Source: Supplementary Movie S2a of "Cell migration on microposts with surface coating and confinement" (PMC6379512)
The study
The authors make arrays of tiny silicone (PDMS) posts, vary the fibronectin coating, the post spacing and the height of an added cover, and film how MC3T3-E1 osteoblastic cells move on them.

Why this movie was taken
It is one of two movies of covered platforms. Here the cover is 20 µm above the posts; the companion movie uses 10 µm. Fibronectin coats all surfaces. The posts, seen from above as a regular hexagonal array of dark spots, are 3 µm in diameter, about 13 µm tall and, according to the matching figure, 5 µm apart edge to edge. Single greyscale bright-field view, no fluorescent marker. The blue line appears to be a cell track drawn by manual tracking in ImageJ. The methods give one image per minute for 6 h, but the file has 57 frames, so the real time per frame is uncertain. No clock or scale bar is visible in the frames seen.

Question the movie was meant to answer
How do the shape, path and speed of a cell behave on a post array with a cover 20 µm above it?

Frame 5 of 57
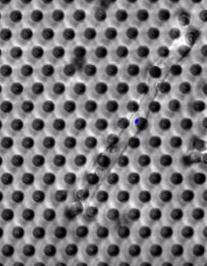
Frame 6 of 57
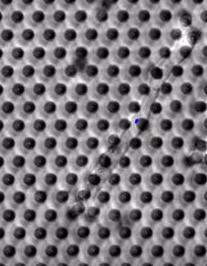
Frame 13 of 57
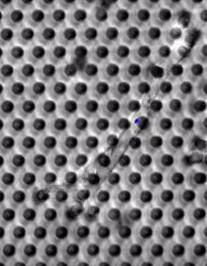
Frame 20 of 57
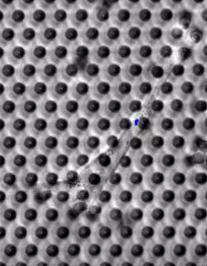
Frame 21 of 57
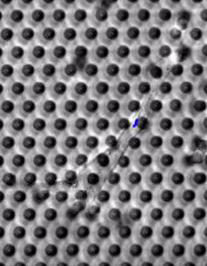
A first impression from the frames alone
Posts that look unusually dark early on are the ones where the retreating rear later catches. Seen: while the cell is still elongated (about frames 4-23), four posts along its axis look darker than their neighbours: one in the upper process, one beside the tracked start, and two in the lower body. The retreating rear later stops at or very near these same posts: the upper one at 25-26, the one beside the track start at about 28-37, the third at about 39-49 and the fourth from 50 on. Other posts along or beside the axis did not visibly become resting places. Inference: the dark posts may be stronger or deeper footholds, perhaps with membrane wrapped around the post head, so the sequence of rear stops would be set well before the rear arrives. Alternative: thicker cytoplasm over these posts darkens them, and any post on the axis could stop the rear.

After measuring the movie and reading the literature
Cell's tail hops from post to post
In one filmed bone-forming cell the retreating tail bent and let go of posts one after another; four of its five measured stops were at posts that had looked darker beforehand, but none of three stops in a second film were, so early darkness is not shown to predict where a tail will catch.

The test that would carry this claim, blind scoring of many cells with membrane and adhesion labels, cannot be run on these files. The one repeat that could be run went against it: in S1d, none of three tail stops was at an early-dark post. No calls remain for further tests.

An osteoblast-like cell stretched along a lane between soft posts withdraws its upper tail. I fitted the post lattice and measured each post's darkness and displacement in every frame. The tail retreats in steps. It holds post 114 in frames 25-26, draws post 96 inward from 1.7 to about 7 px (roughly 2.7 µm) over frames 27-38 and then releases it in one frame. Post 57 is pulled in at that moment and held until 49; as it is released, post 44 jumps to 5.5 px. These are the four posts the first reader named, at the stated frames. The measure is a dark-blob centroid, so post tilt and clinging cell material are mixed.

Were they darker beforehand? In dark area, yes: all four exceed ten other posts lining the lane at overlapping axis distances (p=0.001). But posts and lane were chosen with the outcome known, in one cell, and across the lane darkness does not correlate significantly with later displacement. Core darkness is unspecific, and some of the signal is dark material around the post, also seen at post 70, which was not a stop.

There are exceptions within the movie. Post 127 held the tail at about frames 21-23 without being dark early, so the count is 4 of 5 measured stops. Posts 32 and 31, pale early, were also strongly displaced later. Together with S1d the count is 4 of 8. The stepwise tail itself does repeat in S1d, where post 100 bends by 13 px (about 3.4 µm).

The likeliest reading, not tested here, is mechanical: dark posts were already enclosed or pulled, and a tail enclosing a post drags on it before slipping free. Fixed cells in the paper show wrapped posts, actin rings round only some posts and bent posts at both ends of a cell under this cover height. Selection after viewing and cytoplasmic shading remain serious rivals.

The paper reports wrapping and bending, not the sequence of tail stops; Figs 1, 2, 4, 8, 10 and supplement page 2 were not opened. The same group's double-sided post study reports trailing force building and falling at release. What is left as new is a post-by-post hand-over in one cell and an unrepeated link to darkness.

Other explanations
1. Coincidence plus selection after viewing (about 30%). For: 4 of 8 stops overall, one cell, outcome known when posts and lane were chosen, no correlation across the lane, failure in S1d. Against: complete separation of 4 from 10 lane posts by an automated measure, in three (overlapping) windows.
2. Dark cytoplasm or shading without hold (about 20%). For: much of zA is dark material round the post. Against: posts 70, 32 and 58, which also look covered, have paler cores (zD +1.1, +3.5, +1.0).
3. Fixed post or illumination difference (about 5%). For: 114 and its neighbour 104 stay dark after the cell has gone. Against: 96 returns to normal.
Axis distance alone is disfavoured by overlapping distances; drift (about 2 px) is removed by the lattice fit.

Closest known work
PMC9061871 (passages opened; nearest known): same group and cell type; cyclic elongation, rising traction at front and rear posts, then trailing release with force drop and speed peak. Same: rear load and release on posts. Differs: double-sided posts, force summed by region, no reading of earlier post appearance. PMC6379512 (source, opened): wrapping, actin rings, end-post bending in fixed or static images. PMC10497540 (abstract only): leading protrusions coil round fibres. PMC9814462 (abstract only): dynamic traction on posts. What is left as new is only post-by-post order and one-frame load hand-over in one cell, and an unrepeated link to earlier darkness. No paper predicting rear stops from bright-field darkness was found in title/abstract searches.

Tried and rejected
Core darkness alone: unspecific (122, 84, 10 of 117 off-lane posts). Larger radius: not true of all four. Axis distance: overlapping, does not explain. Intrinsic defect: 96 recovers, 114 only partly. Early displacement as steady predictor: works in frames 1-10, not 12-22. Correlation over all 14 lane posts: not significant. Repeat in S1d: stops 109, 105, 100 had zD +5.6, +9.9, +1.2 and zA -1.6, -5.8, +0.9; its early-dark post 43 (zD -2.7, zA +2.7) lay at the opposite, advancing end. S1a: dark-ringed posts under cells, but cells on top and different focus, so no test. My first draft called the darkness measure blind; it was automated, not blind.

